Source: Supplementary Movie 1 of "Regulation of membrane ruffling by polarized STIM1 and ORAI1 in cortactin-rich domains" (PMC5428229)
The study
The authors ask whether STIM1, a calcium sensor of the endoplasmic reticulum, and ORAI1, a plasma membrane calcium channel, have a role in membrane ruffling (rearrangement of the actin cytoskeleton under the plasma membrane) and in migration of cultured cells. They use live imaging, a calcium entry inhibitor and gene knock-outs.

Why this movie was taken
It is the recording without inhibitor, to be compared with a separate movie in which the inhibitor SKF96365 is added. The cells are C2C12, a mouse myoblast line, transiently transfected with GFP-cortactin. Cortactin takes part in actin reorganization and is used here as the marker to follow membrane ruffling. Single panel, greyscale: brighter means more GFP-cortactin fluorescence. Wide-field epifluorescence, 37 °C, Leibovitz's L-15 medium with 10% serum. One image every 2 s for about 6 min (178 frames). No drug is added. No clock or scale bar is visible in the frames supplied.

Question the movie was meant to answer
Where in the cell is GFP-cortactin found, and does its distribution or the cell outline change over the recording, where and how fast?

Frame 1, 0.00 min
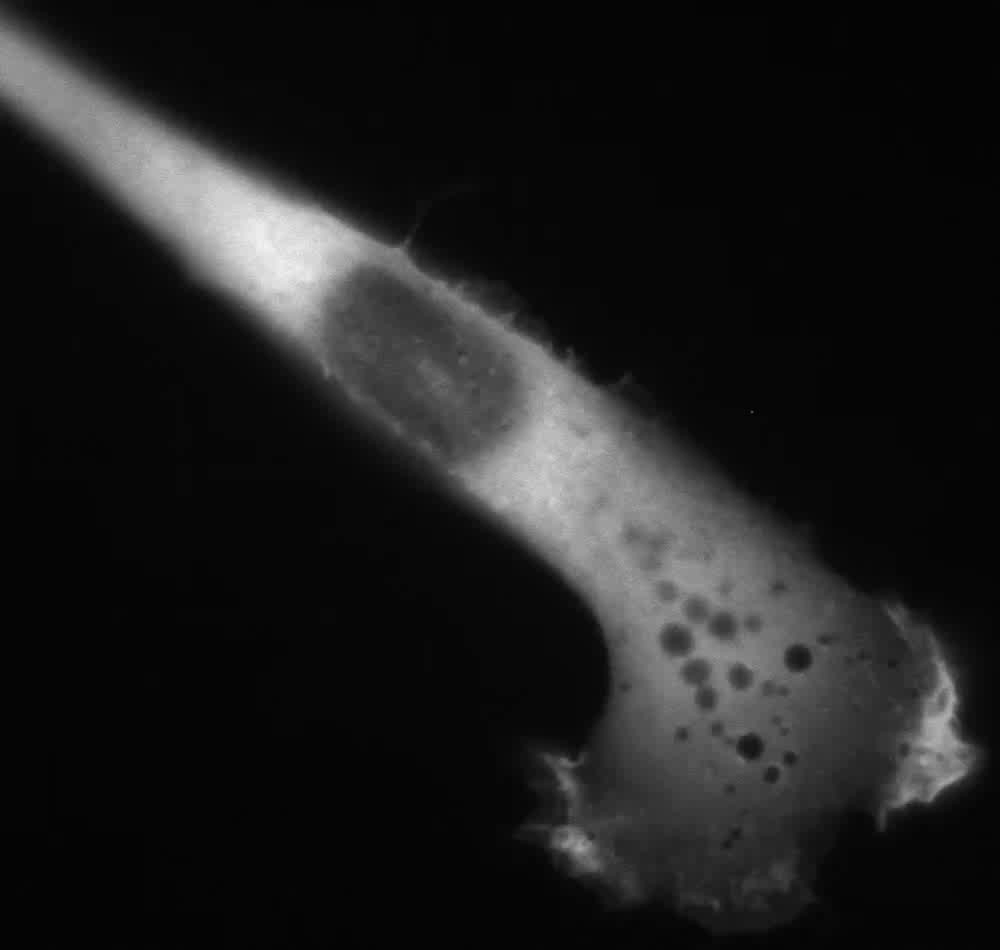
This myoblast is polarised, with a broad front spread at one end of a long, narrow body and its actin machinery concentrated at that front. Cortactin binds actin filaments and the Arp2/3 complex and stabilises branched networks. In other migrating cells, Rac signalling drives such networks to push the membrane outward, and sheets that fail to hold the substrate lift and fold back as ruffles. The study asks whether calcium entry through ORAI1, gated by STIM1 when ER calcium falls, supports this. Here no inhibitor is added, so the movie shows baseline behaviour; calcium itself is not reported.

The cell already appears to be ruffling: GFP-cortactin is concentrated in folded, irregular patches at the two corners of the front, and more weakly along the edge between them. The flank beside the nucleus carries only short, thin projections and one longer fibre. Much of the cortactin is a diffuse cytosolic pool, largely excluded from the nucleus; it looks brightest around the nucleus probably because wide-field signal adds up through the thicker cell body. Round compartments behind the front exclude cortactin. They may be macropinosomes, fluid taken in by closing ruffles, but lipid droplets or other vacuoles would look similar. A single frame cannot show whether the front is advancing.

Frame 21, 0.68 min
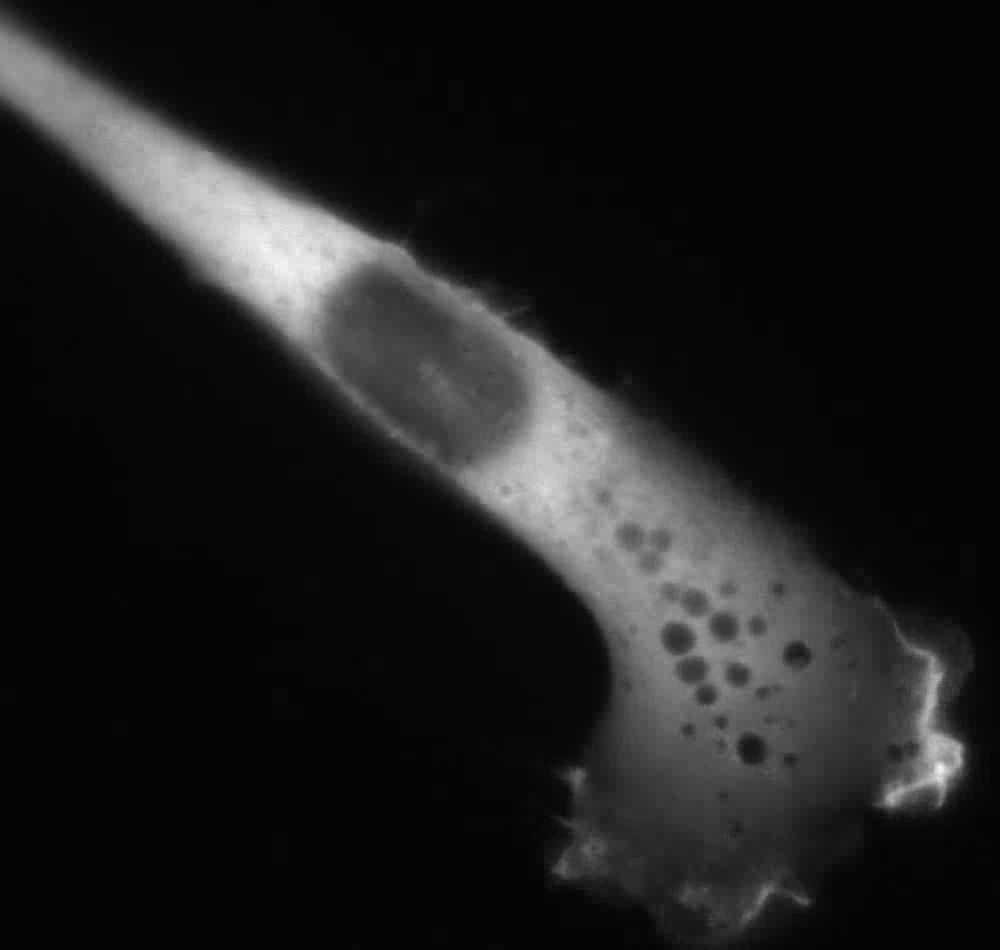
The myoblast is remodelling actin at its front within tens of seconds while its nucleus and body stay put, so this is ruffling without visible migration so far. At the corner on the nucleus's ruffled-flank side, a broad cortactin patch condenses into a narrow, bright ridge, and by about 0.6 min a thin, cortactin-poor sheet extends beyond it. Probably the older sheet lifted and folded back, stacking its branched actin, while new protrusion began outside. Mid-front, a second sharp ridge forms late in the interval; the opposite corner weakens and its projections shorten.

Focus apparently shifted upward, sharpening compartments and blurring the flank fibre, so its fading is not clear retraction, and some ridge sharpening may be optical. One small compartment near the front closes on a larger neighbour and is gone by 0.68 min; they may have fused, as macropinosomes do in other cells, though overlap is possible.

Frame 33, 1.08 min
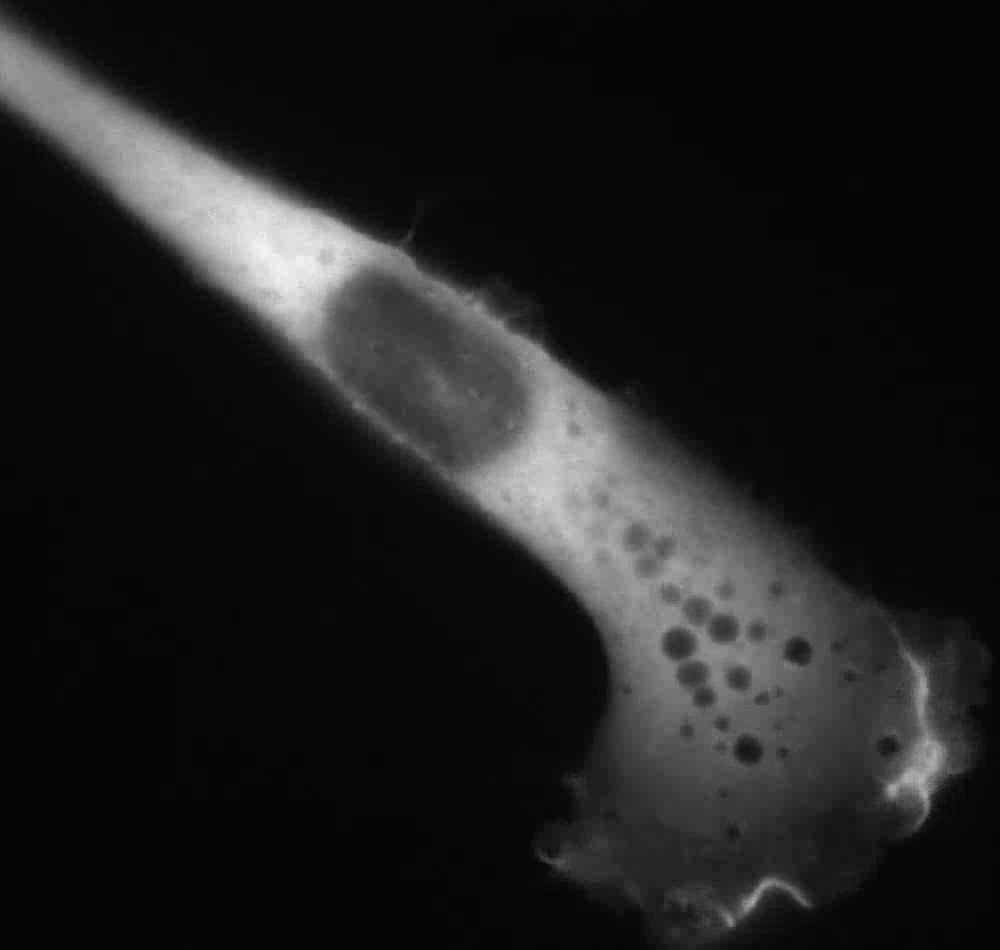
The front is now pushing out and folding back at once, while the nucleus and body barely move. The largest new protrusion is a smooth, cortactin-poor sheet that spreads steadily into the notch between the strongly ruffled corner and the mid-front, so the front gains area there without folding. At the strongly ruffled corner, the thin outer sheet also spreads further as the cortactin ridge behind it drifts toward the cell body. This supports the earlier idea that new protrusion starts outside a folded, older actin network; retrograde flow or collapse of the ruffle could carry the ridge inward. The block at the ridge's lower end thins and, from about 0.9 min, a rounded, cortactin-edged loop emerges there. It may be a macropinocytic cup, but closure is not seen.

Beside this ridge, two small compartments merge into one larger one by about 0.8 min, which then shifts slightly inward. This favours fluid-filled macropinosomes over lipid droplets, without proving their origin.

The opposite corner, weakening earlier, exchanges its spiky patch for a smoother, advancing sheet, so protrusion has resumed there. Mid-front, the ridge becomes a smooth arch. The flank fibre's return with focus confirms that it had not retracted.

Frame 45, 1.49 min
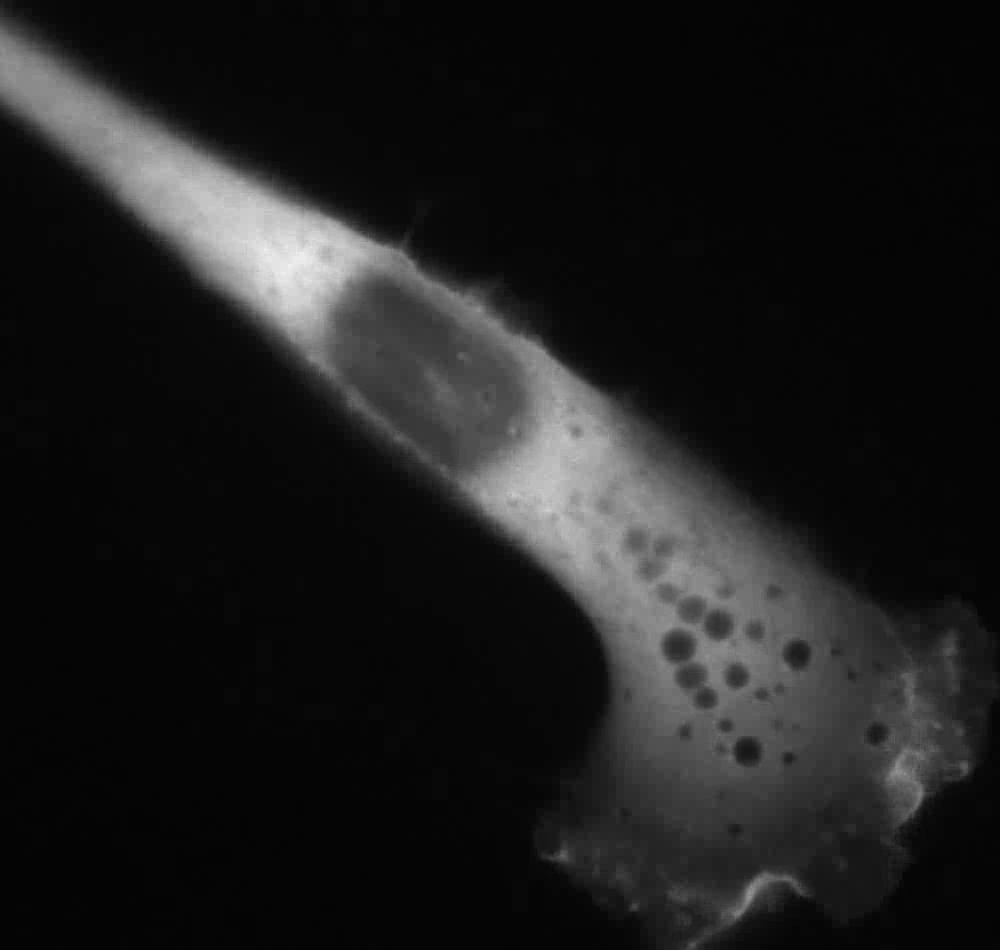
The myoblast is dismantling one ruffle and building cortactin-rich structures farther out, so the actin at this corner turns over within about 25 s. The once continuous ridge drifts farther inward and fades from about 1.2 min, and breaks into patches by 1.49 min. The first cortactin streak appears in the previously poor outer sheet just as this fading begins, at about 1.15 to 1.2 min, and more streaks and spots follow. Loss and gain therefore overlap. Probably the old branched network disassembles and releases cortactin while Arp2/3-driven assembly, or new folding, recruits it farther out; whether the same molecules move across cannot be told.

The loop below persists as a more filled, bright-rimmed patch. No cortactin-free compartment appears inside it, so it gives no evidence of a macropinosome closing. The existing compartment behind the ridge keeps drifting inward.

Between this corner and the mid-front, the smooth sheet keeps spreading outward as a lobe. The mid-front arch outlasts the corner ridge, although it thickens, so ruffles differ in lifetime within one cell. The nucleus has crept forward by about 4% of its length since the start.

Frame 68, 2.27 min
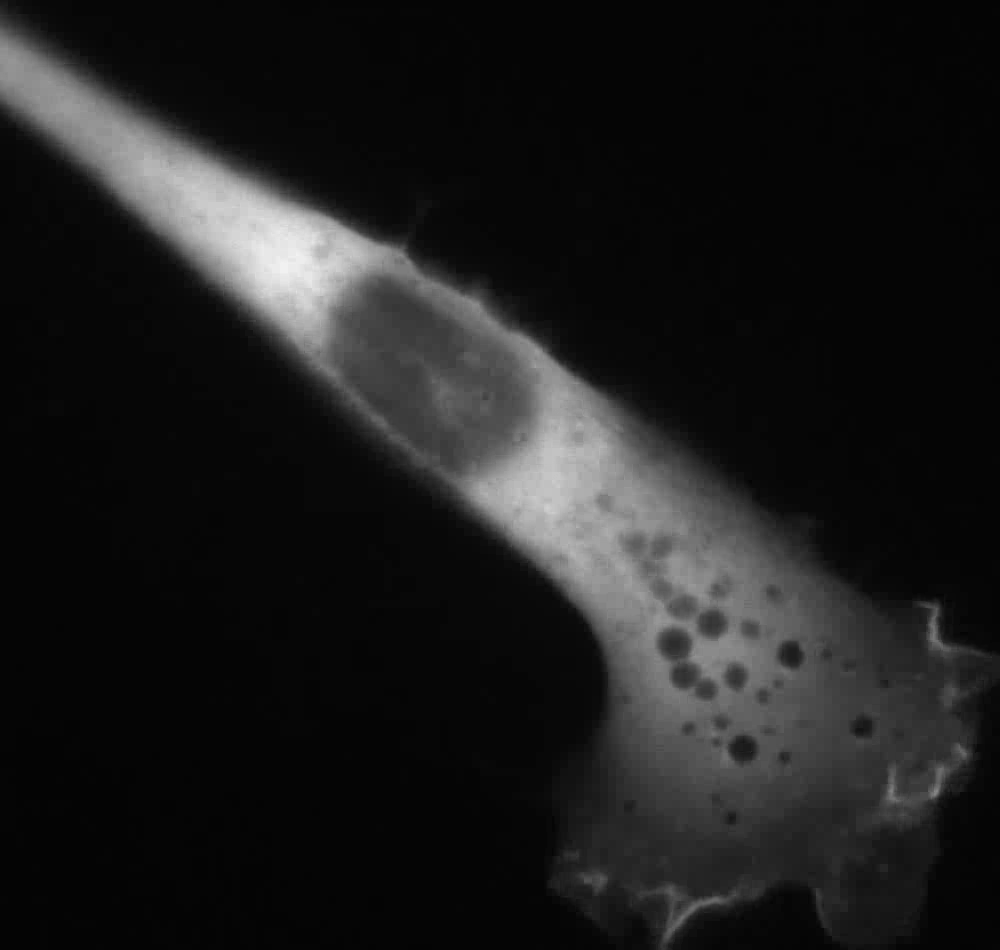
The front's thin sheet is now folding in its turn, so the myoblast repeats the protrude-and-fold cycle without its nucleus clearly advancing. At the strongly ruffled corner, the broad outer sheet gives way by about 1.9 min to sharp cortactin ridges, and its upper margin lies closer to the cell body. Probably poorly anchored membrane lifted and folded back, packing branched actin into creases, although some gain in sharpness comes with refocusing.

The loop below narrows into a streak by about 1.7 min, then thins; by 2.27 min it joins an outer ridge through a curved base, making an open, cup-like fold. No new compartment is left at this site, so the loop's change looks like collapse rather than macropinosome closure. The older compartment behind it drifts a little farther inward.

Mid-front, the arch splits into branching folds. Beside it, the smooth lobe keeps extending with little cortactin enrichment, so outward growth and bright folding are locally separate. The opposite corner draws back slightly as small folds form.

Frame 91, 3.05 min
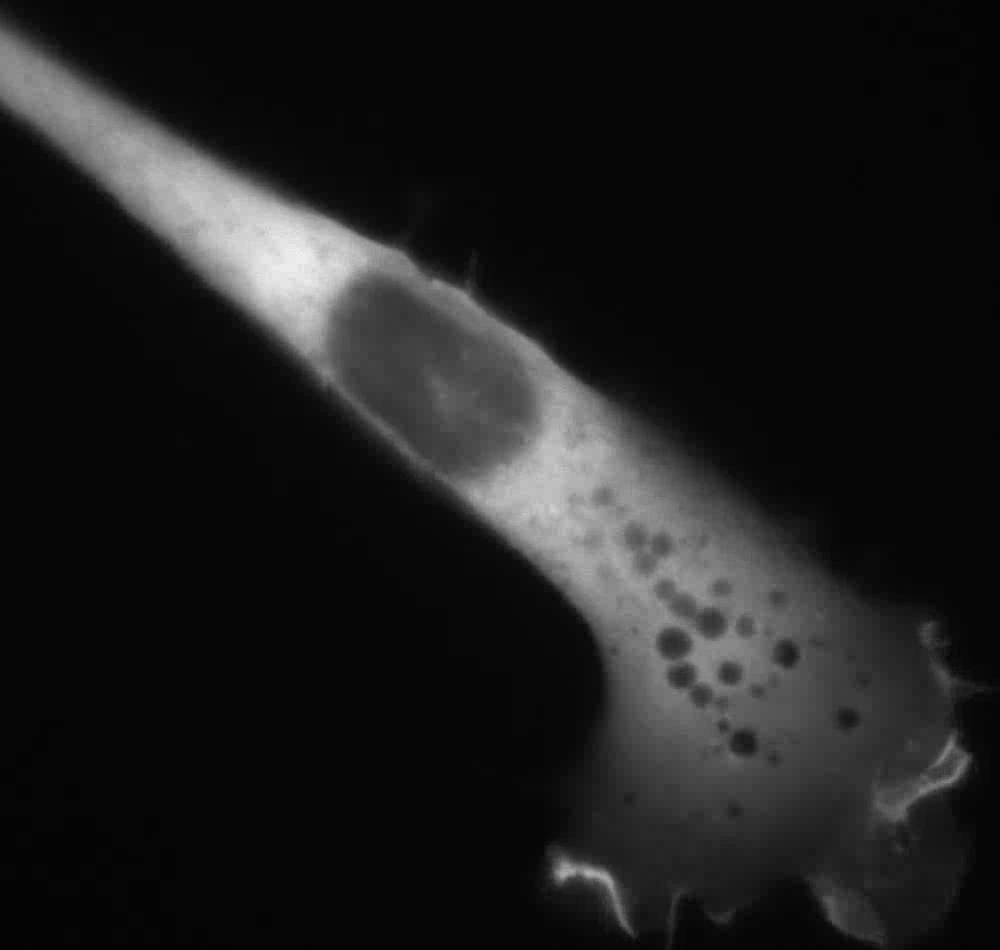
The myoblast is shifting its strongest folding from mid-front to the opposite corner, again without its nucleus advancing. At that corner, small cortactin folds join from about 2.6 min into one continuous bright ridge by 2.92 min, with little sheet left beyond it. Probably the sheet's margin folded up or back, stacking its branched actin. Meanwhile, the mid-front folds shrink to a thin strand, so the long-lived arch has now largely disassembled or moved out of focus.

At the strongly ruffled corner, the open cup flattens into a slanted ridge by about 2.6 min, then widens into a bright-edged band; no new compartment pinches off, again favouring refolding over macropinosome closure. The ridge above it curls into a hook and weakens. The smooth lobe keeps spreading outward on this side, while its mid-front side brightens into a fold, so a single lobe can protrude and fold at once. The older compartment continues inward; the loss of tiny ones coincides with a focus change.

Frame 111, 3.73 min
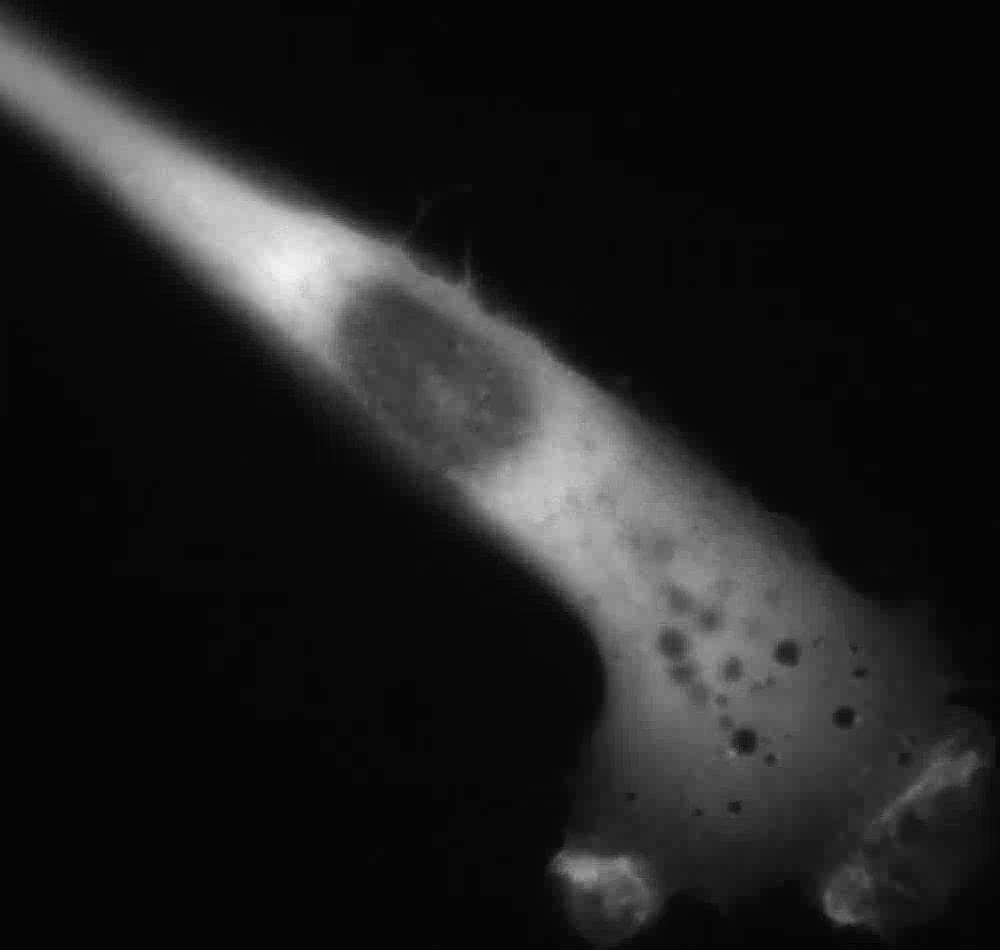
The myoblast now pushes new membrane out at both corners as the folds there loosen, so the ruffling cycle returns to protrusion while the nucleus barely moves. At the opposite corner, a rounded lobe spreads beyond the cortactin ridge from about 3.2 min, weakly filled with cortactin from the outset. The ridge's outer limb fades into this lobe by about 3.6 min, whereas the limb along its base stays bright. By 3.73 min the lobe is fuller and uneven inside, probably as branched actin assembles in it and the sheet crumples. Its rounded outline could suggest a macropinocytic cup, but no closure is seen.

At the strongly ruffled corner, the bright-edged band narrows to one ridge by about 3.4 min. A thin, rounded sheet then extends outside it as the ridge broadens and dims, and the hook above is lost. The neighbouring smooth lobe stops spreading and its mid-front fold rounds into a bright loop. The mid-front strand disappears.

Small compartments sharpen near the front while those nearer the nucleus blur, so this is mainly refocusing; one behind the ridge could be new.

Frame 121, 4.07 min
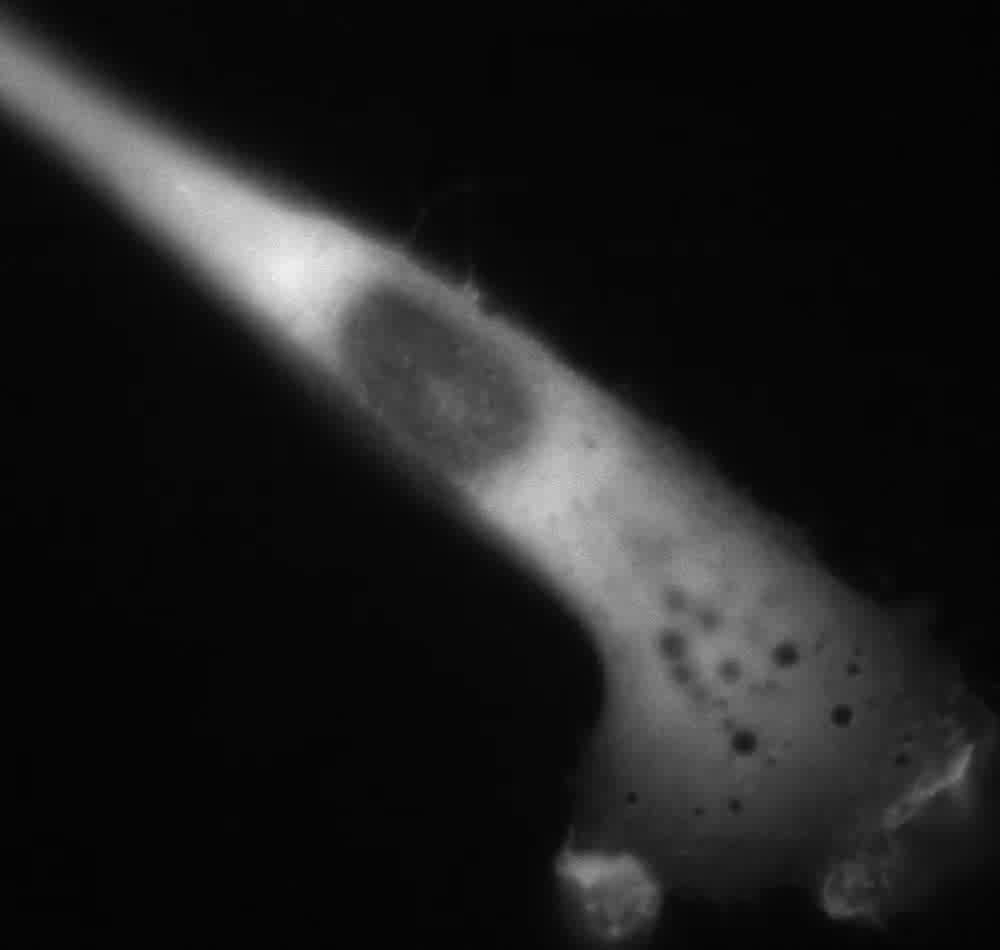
The front's folds are now unpacking more than they are building, while the nucleus creeps on, about 8% of its length forward since the start. At the strongly ruffled corner, the broad ridge frays from about 3.9 min, opening into strands around a small gap, and is a narrower streak by 4.07 min. The thin sheet outside it becomes barely detectable; it may have withdrawn or thinned, or left focus. Fine cortactin spots and streaks lie just behind the ridge's outer end from about 3.8 min, perhaps small new folds or remnants of the old one. The neighbouring bright loop dims into a patchy ring, probably as branched actin disassembles and releases cortactin.

The opposite lobe gains an angular cortactin rim on its outer side from about 3.9 min, with fine folds inside, so branched actin is probably gathering at its margin. Its smoother look at 4.07 min comes with a sudden blur of the whole cell and does not show cortactin spreading out. The lobe gains little area and leaves no compartment, so a crumpled sheet and an open cup both remain possible.

The possibly new compartment behind the ridge stays visible through refocusing, so it is a real structure, although its origin was not seen. Changes around the nucleus follow focus.

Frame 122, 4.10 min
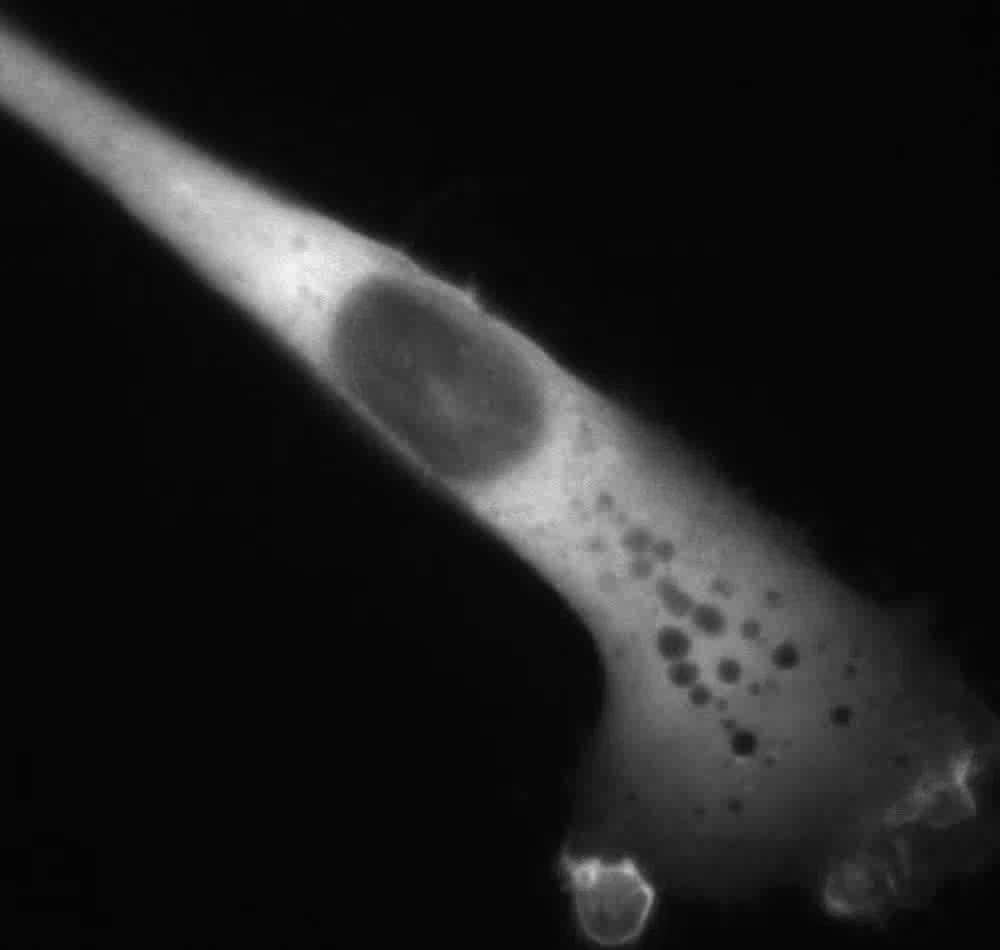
The myoblast has probably changed little in these 2 s. The focal plane jumped upward, as the whole cell changes at once: the nucleus reaches its full, sharp outline, while the substrate-level flank fibre fades without evidence of retraction. The jump does show how the front is built in depth. The opposite lobe keeps its size, and the rim seen before the last blur is back, now thin and sharp around a dimmer interior, so its margin probably stands above the substrate, with branched actin concentrated there. A raised, open cup is therefore plausible, though no closure is seen and a crumpled sheet is not excluded. At the strongly ruffled corner, the streak gives way to a forked, angular fold, probably the upper part of the same ruffle.

Many more cortactin-excluding compartments appear, extending toward the nucleus and even behind it. They were probably already there, higher in the thick body, and their wide distribution means they need not all derive from front ruffles.

